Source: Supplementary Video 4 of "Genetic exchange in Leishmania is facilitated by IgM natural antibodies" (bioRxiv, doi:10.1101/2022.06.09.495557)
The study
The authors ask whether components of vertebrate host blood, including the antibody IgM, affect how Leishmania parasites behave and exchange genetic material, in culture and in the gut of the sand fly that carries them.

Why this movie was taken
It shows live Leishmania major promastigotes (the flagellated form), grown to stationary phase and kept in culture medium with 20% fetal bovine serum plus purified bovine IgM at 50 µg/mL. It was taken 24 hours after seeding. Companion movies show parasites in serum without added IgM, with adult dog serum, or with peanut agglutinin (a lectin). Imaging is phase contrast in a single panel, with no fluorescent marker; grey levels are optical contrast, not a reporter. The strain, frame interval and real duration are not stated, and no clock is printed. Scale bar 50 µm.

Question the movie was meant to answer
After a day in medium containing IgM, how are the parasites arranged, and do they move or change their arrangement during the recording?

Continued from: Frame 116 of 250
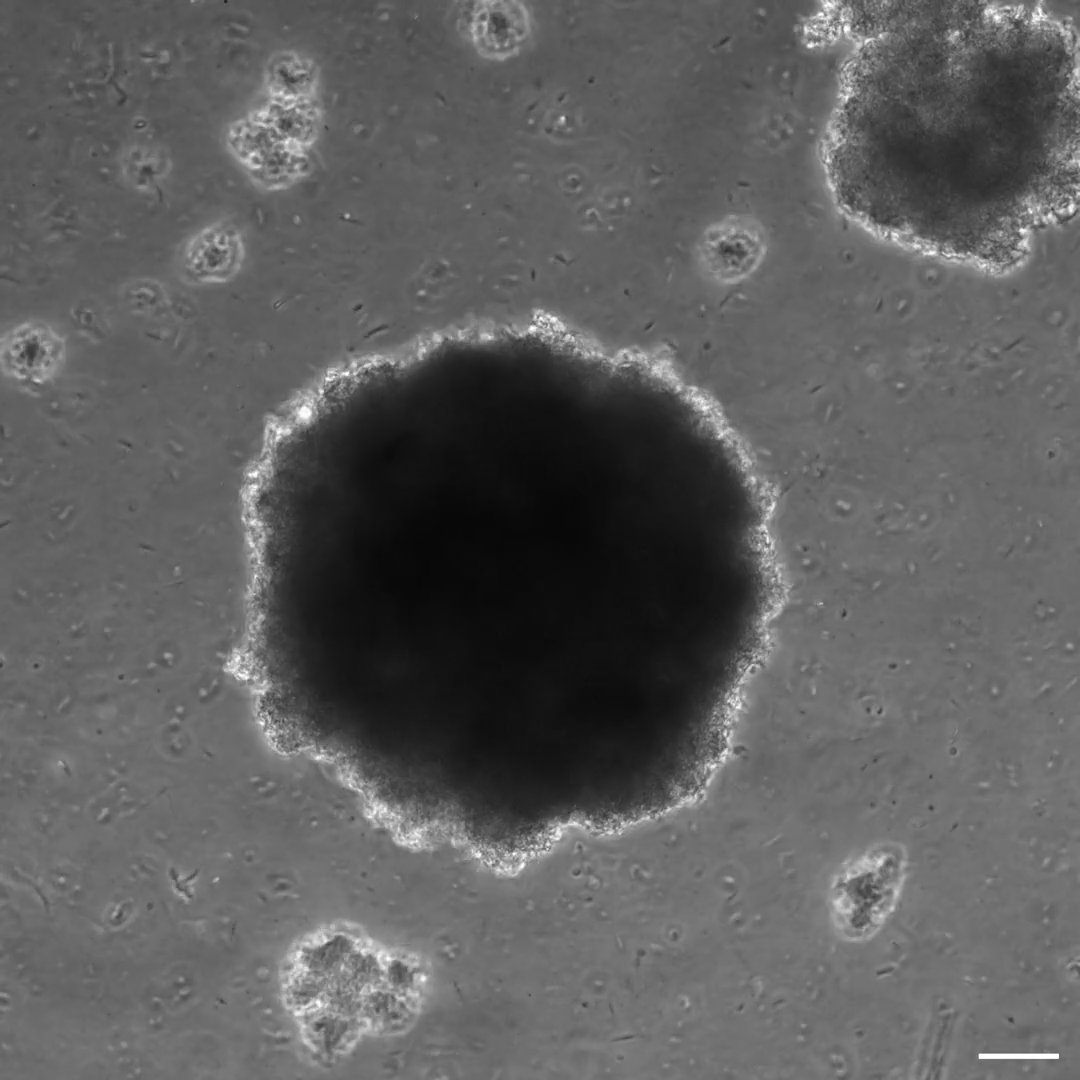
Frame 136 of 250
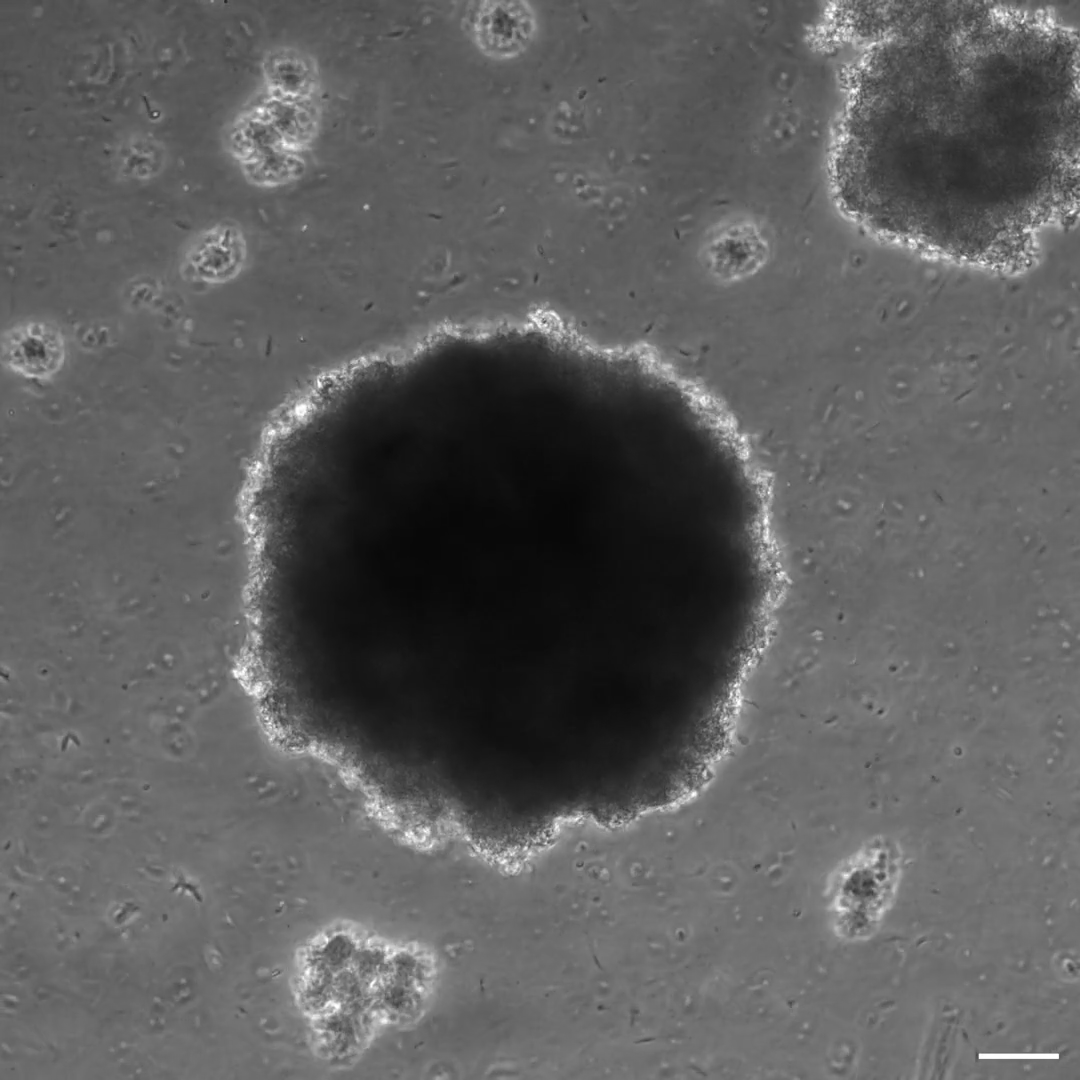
The largest aggregate now turns very slowly: rim regions on opposite sides move in opposing directions around its edge, fitting a counterclockwise turn of about half a degree on average, with little change in width. Its bound parasites may pass force around the rim, probably from many flagella whose pulls do not quite cancel.

The second large mass reverses its earlier advance: its free edge retreats about 3–4 µm from the neighbouring round cluster, with its notch and dark zone about as wide as before. Rocking remains likely. Between the leftmost round cluster and the largest mass, a small ring-like group and a loose group of a few cells, clearly apart earlier, have come together until they touch or overlap. This could be an encounter leading to attachment, or two groups passing at different depths.

Several smaller clusters and the one near the base drift 2–6 µm in a similar direction, as does a fibre-like, probably inert object beyond the base cluster, so weak shared flow contributes. It cannot explain everything: the elongated cluster moves the other way and pinches near one end, and the two-lobed cluster's lower lobe becomes more deeply indented. None separates, and single cells keep swimming.

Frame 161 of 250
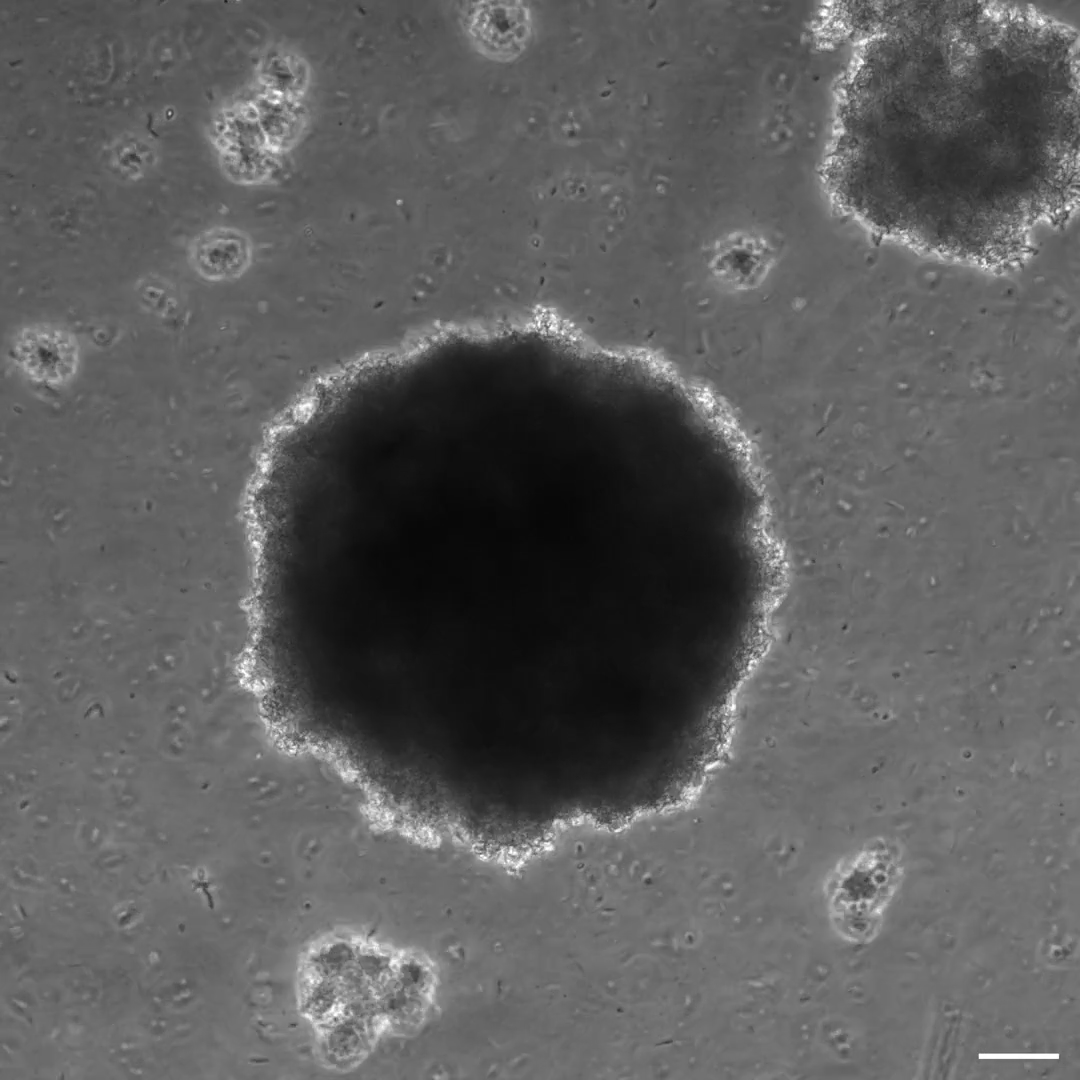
The aggregates keep moving independently and none comes apart, so the parasites' links still transmit force while holding. The two-lobed cluster's lower lobe swings about 10 µm toward the leftmost cluster's side, twice as far as its upper lobe. The leftmost cluster and the one below the two-lobed cluster move the other way, by about 8 and 4 µm, and the round cluster beside the second large mass moves about 7 µm along yet another line. No single current gives these opposed drifts, so each cluster's own flagella probably contribute. The cluster below the two-lobed one rounds up, probably by rolling or repacking.

The second large mass reverses again, its free edge advancing about 3–4 µm, as continued rocking would produce. The largest mass hardly moves, so its slow turn has stalled rather than become steady spinning. The ring-like group and the loose group beside it stay in contact or overlap.

Near the base cluster, the rosette of a few slender cells shifts about 10 µm and reorients while still joined. Such rosettes could be the simplest IgM-linked aggregates, but dividing promastigotes can also stay joined in rosettes in culture, and nothing here separates the two.

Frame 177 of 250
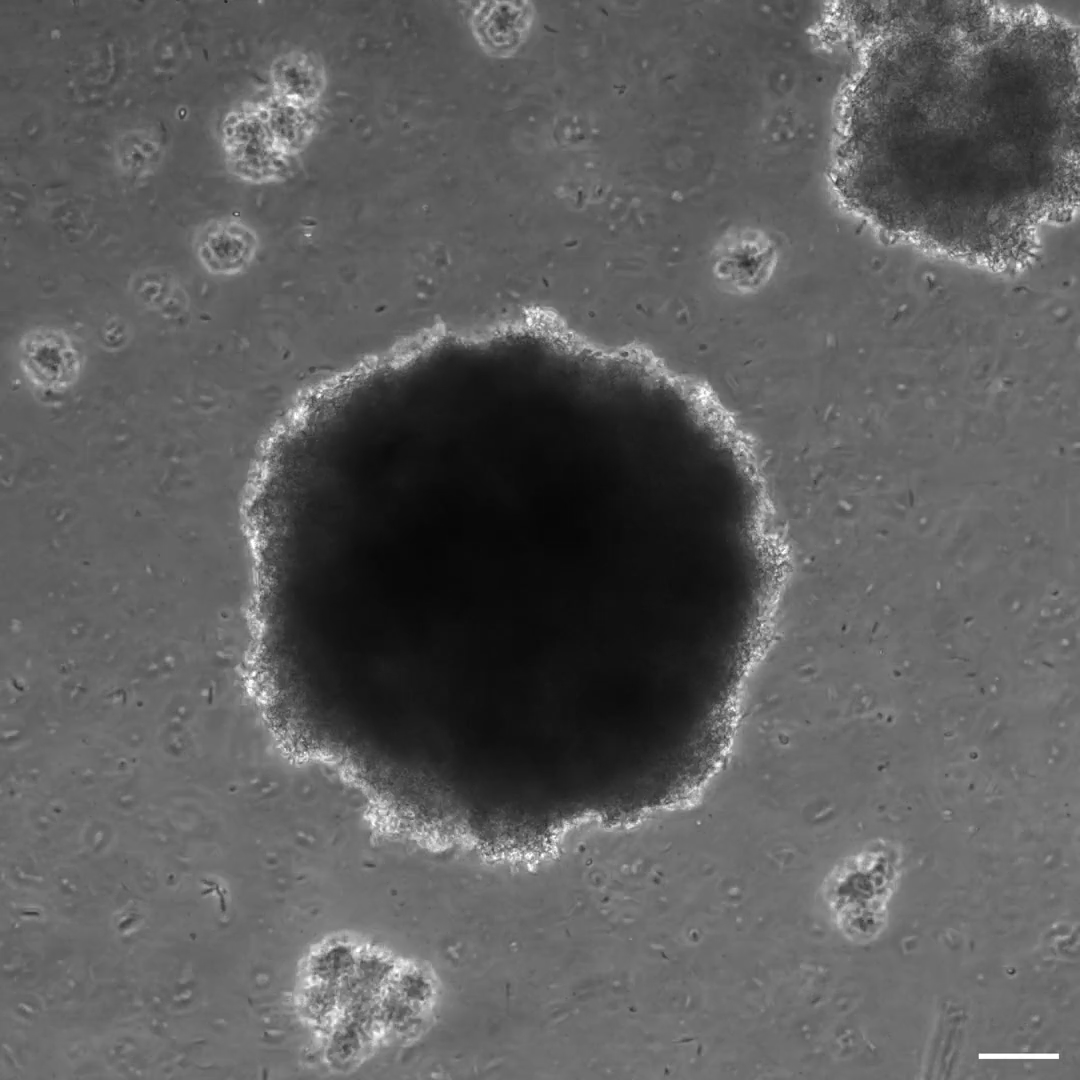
The largest aggregate resumes its slow counterclockwise turn, so its bound parasites still shift it as a unit. The rim nearest the base cluster slips about 5–8 µm along the circumference, the flank on the leftmost cluster's side about 5–6 µm, and the opposite rim only 2–3 µm. That is about 1° on average, in the direction seen before; the turn is intermittent and uneven, probably because many opposed flagellar pulls leave a small, varying net torque.

The two-lobed cluster swings back, its upper lobe by about 9 µm and its lower lobe by about 5–8 µm. The upper lobe is again round above a narrow neck that holds, supporting a flexible link. The second large mass retreats about 4–5 µm, continuing its rocking.

The rosette shifts about 8 µm and rearranges its arms while remaining joined. These moves and several smaller clusters share a sideways component, consistent with weak flow; the base and elongated clusters barely shift, however, so flow alone is insufficient. No clumps fuse or separate.

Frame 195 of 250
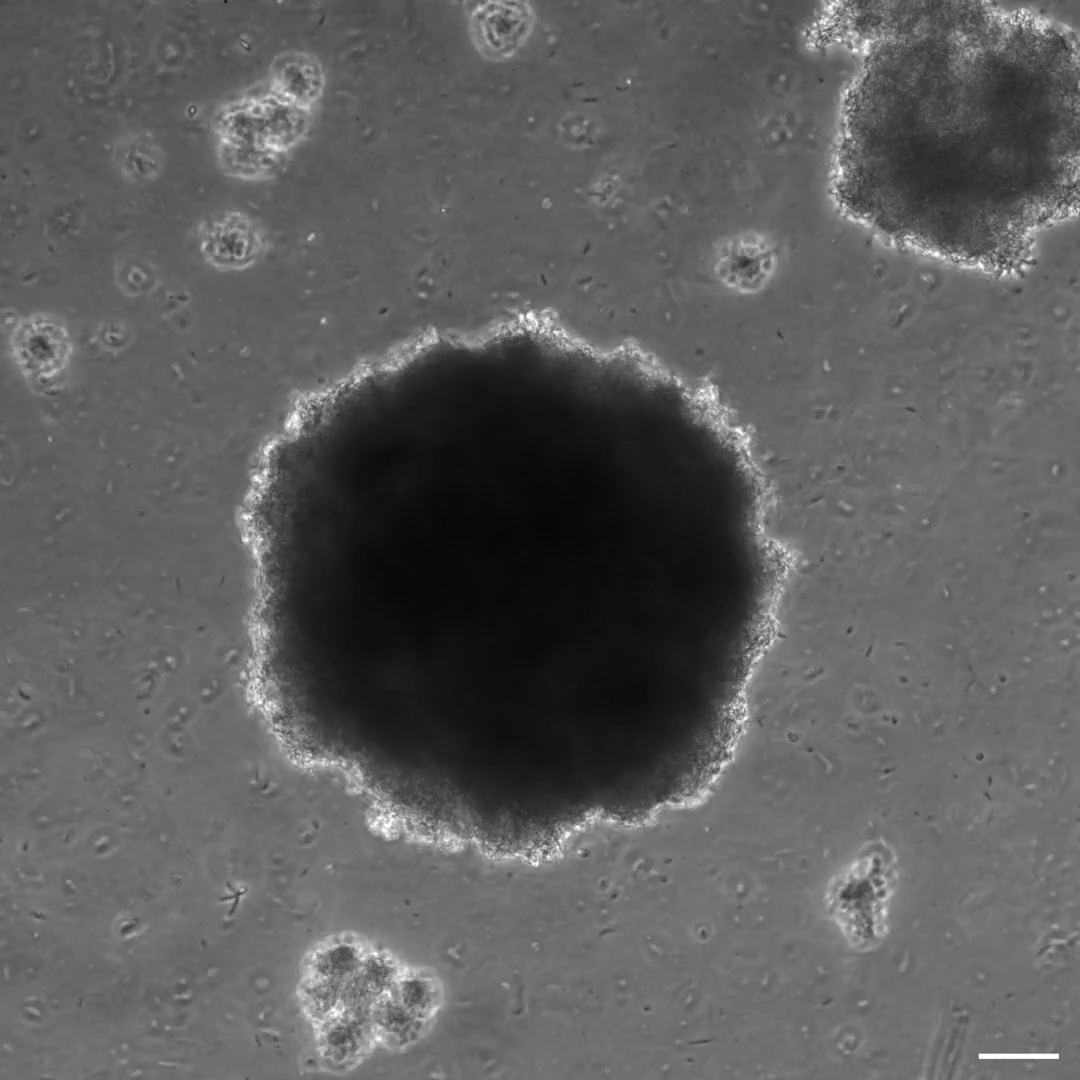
Contact between small groups of parasites can be brief. The ring-like group and the loose few cells beside it, which had come together earlier, draw apart again and leave a clear gap. They were distinct before they met, so this is probably the end of a weak or only apparent contact, perhaps between groups at different depths, more than the breaking of an established clump. If they did attach, few bridges would hold such small groups and swimming cells could pull them apart.

Larger clusters strain but hold. The two-lobed cluster's lower lobe pinches into two tiers, and clefts between the base cluster's lobes become clearer, suggesting tightly bound subunits joined by weaker seams. The leftmost cluster moves about 7–12 µm outward while the rosette shifts about 13 µm the opposite way, again favouring local forces over one current.

The largest mass turns about 1° further counterclockwise, most at the rim nearest the base cluster, where surface tufts slip about 8 µm. Its outer tuft does not follow and projects more sharply, so surface parasites also deform locally. No clumps fuse.

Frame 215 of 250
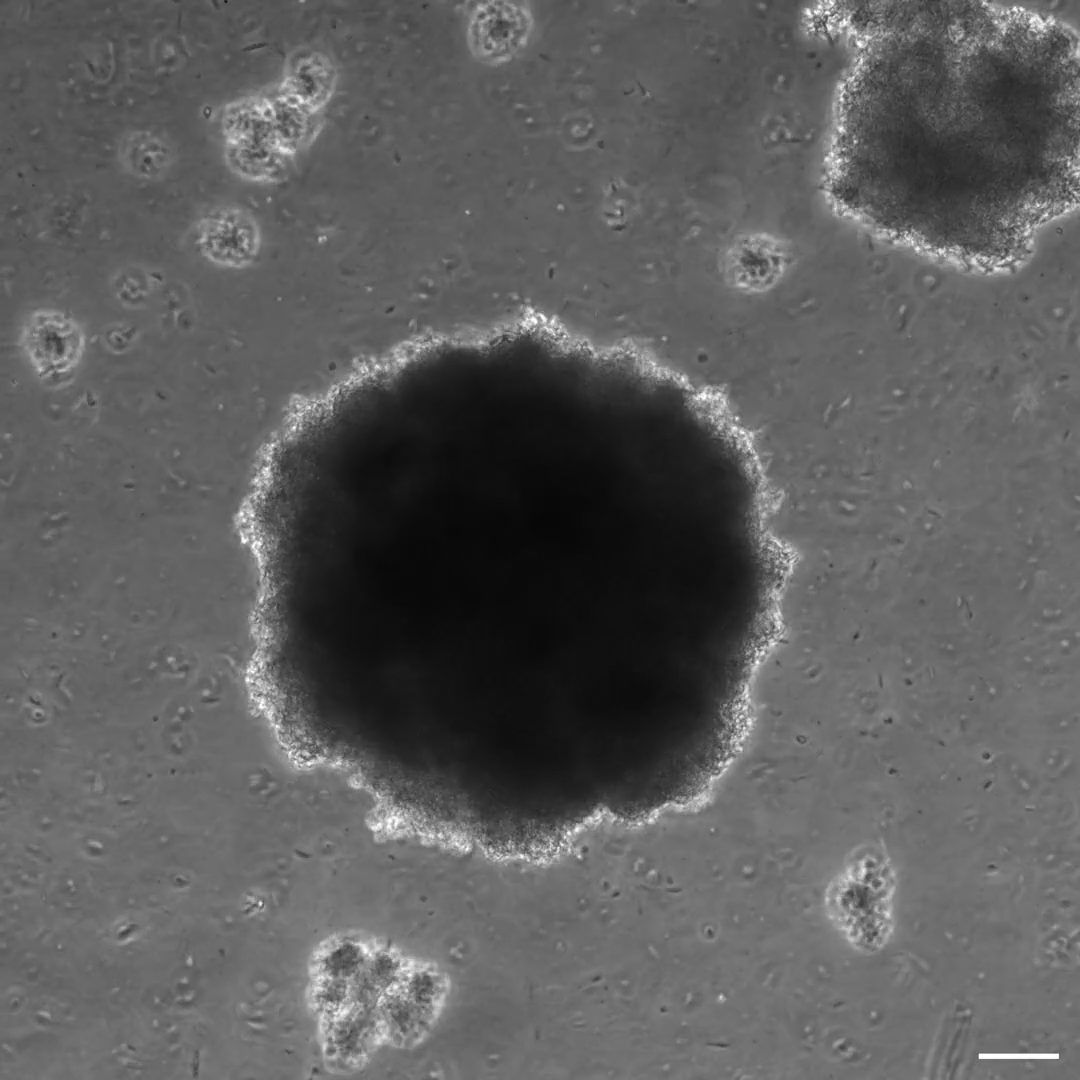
The parasite aggregates keep moving at their own pace, and two of them are now converging. The round cluster beside the second large mass drifts about 6 µm toward it and grows a spiky fringe on that side, while the mass's edge advances about 4 µm, continuing its rocking. The gap narrows from roughly 40 to 35 µm, but nothing touches, so this shows how clumps could meet, not a merger.

The leftmost cluster reverses inward by about 8 µm, and the two-lobed and base clusters shift 3–6 µm the same way. Weak flow may contribute, yet the cluster between them hardly moves. The two-lobed cluster's neck still holds.

The rosette travels about 13 µm and its open arms become a compact knot, so its few cells probably stay joined while pivoting. The ring-like group and the loose cells it left remain apart.

The largest mass has nearly stalled again, with mainly small rim tufts changing shape.

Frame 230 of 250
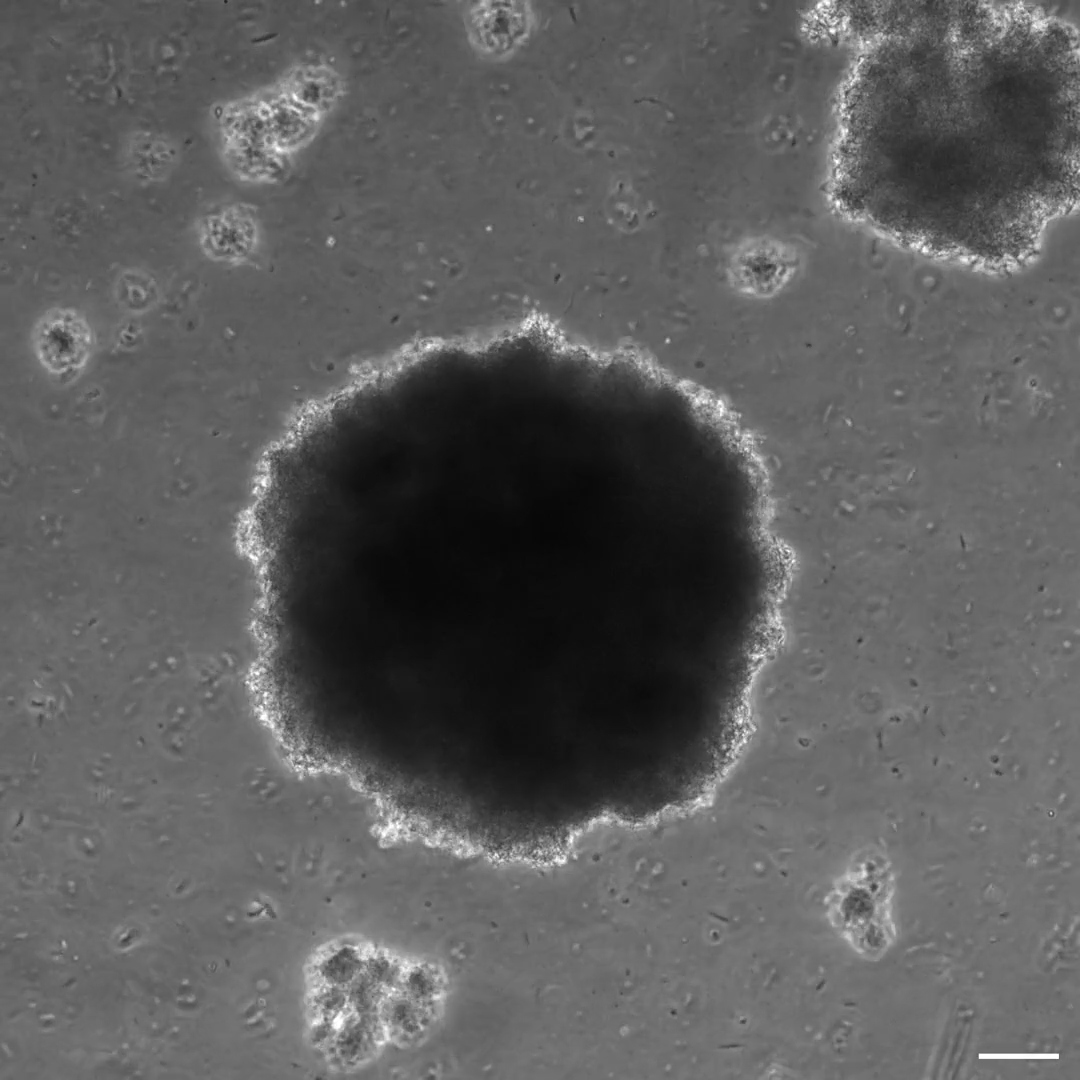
The aggregates are still being moved and bent without losing their members, and part of this motion now looks shared. The leftmost cluster travels about 6 µm inward, and the ring-like group, a small group beside the leftmost cluster, the rosette and the round cluster beside the second large mass shift about 4–7 µm with a similar sideways component. Weak flow probably contributes, but the base cluster and the two-lobed cluster's lower lobe hardly follow, so local flagellar forces remain likely.

The two-lobed cluster's upper lobe settles against the lower one and their neck broadens, showing that the junction can shorten as well as stretch. The rosette reopens its arms, supporting cells pivoting about a shared attachment, and the elongated cluster pinches again.

The largest mass moves again: its flank on the leftmost cluster's side slips about 4 µm around the rim and the whole mass shifts about 2 µm, so slight displacement is mixed with about half a degree of turning. The second mass backs off slightly as its neighbour keeps moving in the same direction, so the gap hardly changes and they do not touch.

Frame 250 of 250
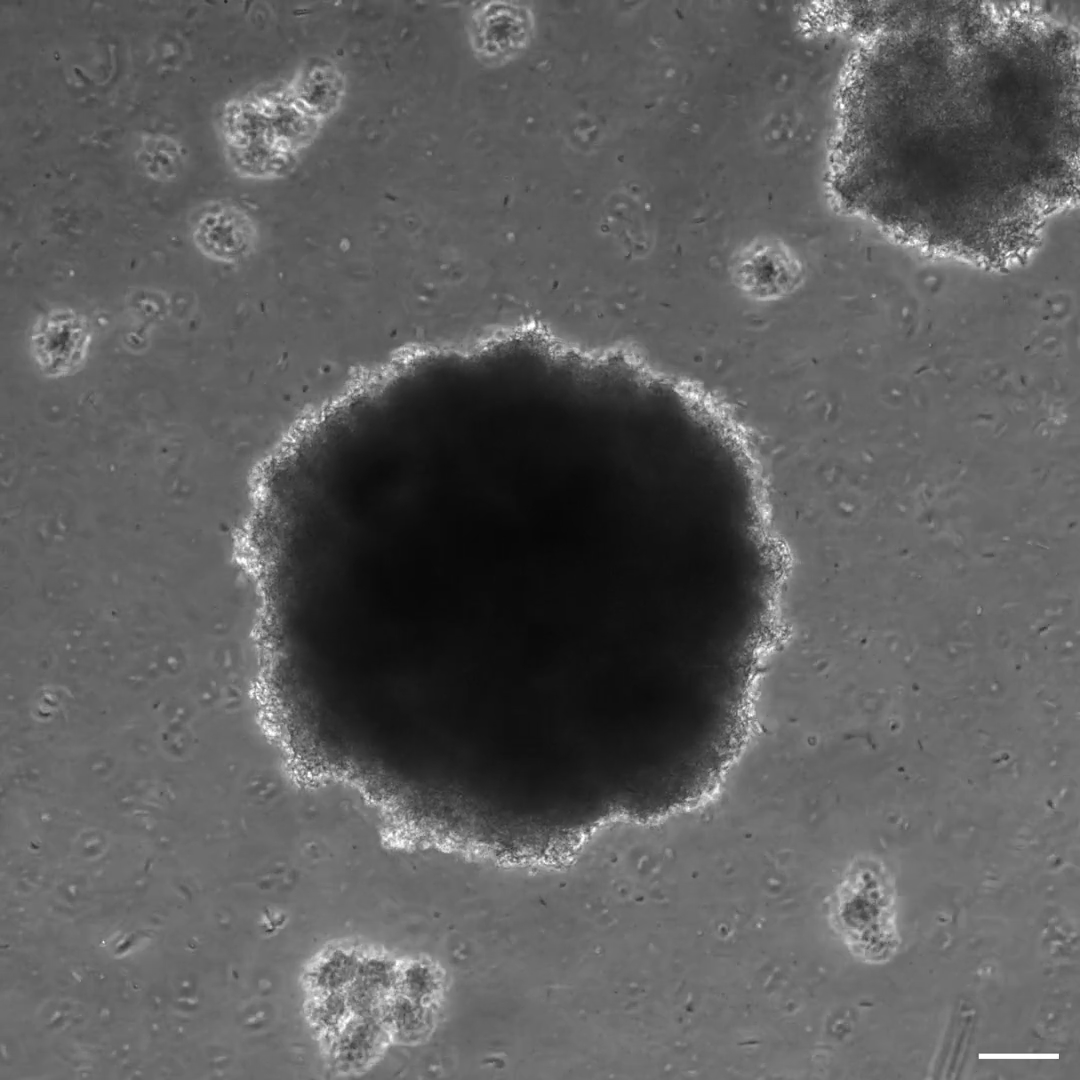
The parasites end the recording still aggregated and still moving. The largest mass makes its biggest single turn, about 1.5° counterclockwise: its flank on the leftmost cluster's side slips about 8 µm around the rim, the rim nearest the base cluster about 3–5 µm and the opposite rim about 4 µm the other way, while the far side moves less. Bound flagella probably supply this small, uneven torque. The rosette travels about 10 µm and the leftmost cluster hardly moves, so a uniform current cannot explain both.

The two-lobed cluster's upper lobe becomes round again above a clearer neck, and the elongated cluster loses its pinch, so these deformations are reversible. The ring-like group again approaches both the loose cells it parted from and the small group beside the leftmost cluster, without clear contact. The second mass keeps its notch at about the same width, and its neighbour edges closer, to roughly 30 µm, without contact.

Over the movie, large clumps neither fuse, disperse nor measurably grow, suggesting durable but flexible links, while many free cells still swim. IgM bridging would fit, but a matched culture without added IgM is needed; genetic exchange is not shown.

